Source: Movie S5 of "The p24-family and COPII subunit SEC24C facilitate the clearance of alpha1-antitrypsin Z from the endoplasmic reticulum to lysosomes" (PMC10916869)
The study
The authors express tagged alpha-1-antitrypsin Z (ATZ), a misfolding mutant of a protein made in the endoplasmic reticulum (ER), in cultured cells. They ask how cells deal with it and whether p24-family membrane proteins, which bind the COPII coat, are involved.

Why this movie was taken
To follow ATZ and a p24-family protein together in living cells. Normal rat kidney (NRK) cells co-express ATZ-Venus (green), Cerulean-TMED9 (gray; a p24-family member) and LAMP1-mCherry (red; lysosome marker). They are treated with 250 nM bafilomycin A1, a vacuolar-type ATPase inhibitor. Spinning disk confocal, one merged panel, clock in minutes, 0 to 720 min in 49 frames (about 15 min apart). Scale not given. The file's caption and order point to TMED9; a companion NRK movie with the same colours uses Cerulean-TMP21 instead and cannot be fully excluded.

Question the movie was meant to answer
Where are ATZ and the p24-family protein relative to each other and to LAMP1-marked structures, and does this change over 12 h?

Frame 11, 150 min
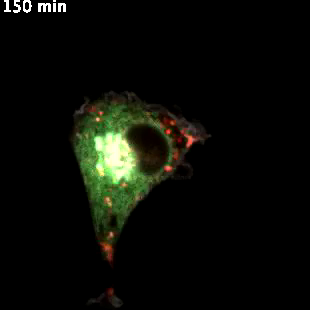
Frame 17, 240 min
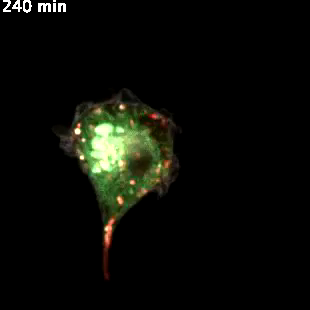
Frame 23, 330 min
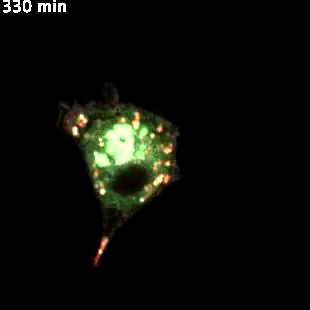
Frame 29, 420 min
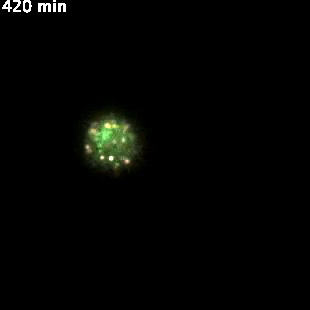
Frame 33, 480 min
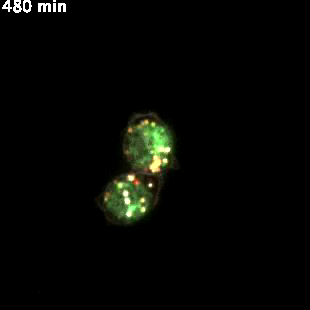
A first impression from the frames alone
The nuclear envelope and ER shift from ATZ-dominated to relatively TMED9-rich. Frames: the mother's nuclear rim and mesh are ATZ-rich at 120-195 min. From 570-600 min the daughters' rims, especially the sister's at 645-720 min, are thin TMED9-rich lines with little ATZ, and the mesh also looks less ATZ-dominated. Established: the nuclear envelope is continuous with ER. Inference: ATZ may have been concentrated out of ER into compartments while TMED9 stayed in, or returned to, ER. This qualifies the summary's view that mesh ATZ stays level: the ratio may change even if total brightness does not. Section level, display scaling and rising TMED9 expression are alternatives.

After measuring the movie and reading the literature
One daughter's nuclear rim shows little ATZ
In one daughter cell of the one division filmed, the thin membrane around the nucleus ends up showing the carrier protein TMED9 with almost none of the misfolded cargo ATZ, but the movie's colour is too coarse, and the single case too few, to show that this is a change over time.

The nuclear envelope is continuous with the ER, so its rim is a fair place to ask what remains in the ER once misfolded ATZ has been gathered into compartments. The reader saw the rim turn from green in the mother to gray in the daughters.

What comes first is what is missing. The claim needs raw two-channel rim profiles over time, an ER marker, z-stacks and a non-misfolding Venus cargo. None is available. It rests on one division in one movie.

The one test possible on the rim's colour went against a measurable shift. The movie stores colour at half resolution, in blocks wider than the rim. When I repainted the sister's rim in the mother's rim colours and re-encoded it, the range of outcomes covered the observed value at 4 of 4 frames. The observed rims were less green than the mother's mesh at 3 of 4 frames, and never as neutral as pure gray paint. The file's real encoding history is unknown, so the test is approximate.

Other measurements also oppose a steady shift. The mother's rim proxy rose before division, from 0.52-0.92 to 0.8-1.16. The sister's went 0.39, then 0.55-0.62, then 0.27-0.33. TMED9 on the rim did not rise. The mesh ratio steps down at mitotic rounding, when blurred puncta enter the measurement, and its late values match frame 1.

One piece of evidence supports the end state. Fig. 3D shows this same cell in separate channels. At 12 h the sister's rim is a clear arc in TMED9 and nearly black in ATZ, in 1 of 2 daughters; the other shows no rim there. This is judged by eye on a linear display. At 0 h, TMED9 already outlines the mother's nucleus more crisply than ATZ, so the contrast may be partly old.

Other movies do not repeat the shift. The only testable one, S8 with 3-methyladenine, goes the opposite way after its first frames. S6 shows no net loss of mesh ATZ. S1's mesh ATZ falls noisily, 50 at the start, 69 at its early peak, 41 at the end; in S11 (shTMED9) it rises.

Seen: a late rim with TMED9 and little ATZ, in one cell. Untested: whether it changed, and why. Draining of ATZ out of the ER is the likeliest cause if it did (inference); a return of TMED9 has no support. The nearest paper I opened, PMC5102109, already shows Z-antitrypsin in puncta apart from reticular ER membrane proteins. What is left as new is small: TMED9 on one daughter's nuclear rim.

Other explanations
1. Codec plus geometry, no real shift (about 40%): the sister's rim is an isolated line beside black, the mother's is embedded in mesh. For: mother-rim colours on that geometry reproduce the observed colour at 4 of 4 frames; flat chroma blocks; the ratio falls most at frames 47-49, as the rim becomes isolated. Against: Fig. 3D has separate channels and still shows the contrast, though its linear display can hide a dim ATZ rim. 2. Section level and out-of-focus puncta after division: likely for the mesh step, which coincides with rounding; not tested by z-stack. 3. Venus bleaching (about 5%): puncta brighten, but a separate ER pool is not excluded. 4. Rising TMED9 expression (about 5%): no rim rise. 5. Unequal resynthesis after mitosis (about 5%): untested; plain dilution would leave the ratio unchanged. Percentages are judgements.

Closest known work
Nearest opened: PMC5102109 (passages). Same: Z-antitrypsin and luminal mCherry-ER in puncta while membrane proteins reticulon 4a and atlastin stay reticular. Differs: those are curvature proteins, not TMED9; inclusions in CHO cells; the passages show no rim time course or bafilomycin. Left as new: only that TMED9 outlines one daughter's nuclear rim with little ATZ. PMC10916869 (source, opened, passages): same data and the ER-to-lysosome route; no rim comparison found. PMC12052135 (opened, passages): misfolded GPI-anchored protein in ER and nuclear envelope moves to the Golgi with TMED9; different cargo. Abstracts or titles only: PMC8993113, PMC11414720, PMC8486381.

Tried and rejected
Reading true rim colour from the movie: rejected after re-encoding. TMED9 rise as the cause: no rise in rim B. TMP21 movies as replicates: mesh gray clipped to zero. Bleaching of the whole Venus signal: saturated green area grows. My first draft's 'S1 mesh fell about 40%' compared the early peak with the end; from frame 1 it is 50 to 41. Its 'both rim signals fell' holds for the sister at frames 42-49, not for every daughter rim. Upper daughter segmentation failed at frames 42-43. Figure pixels could not be loaded for measurement.

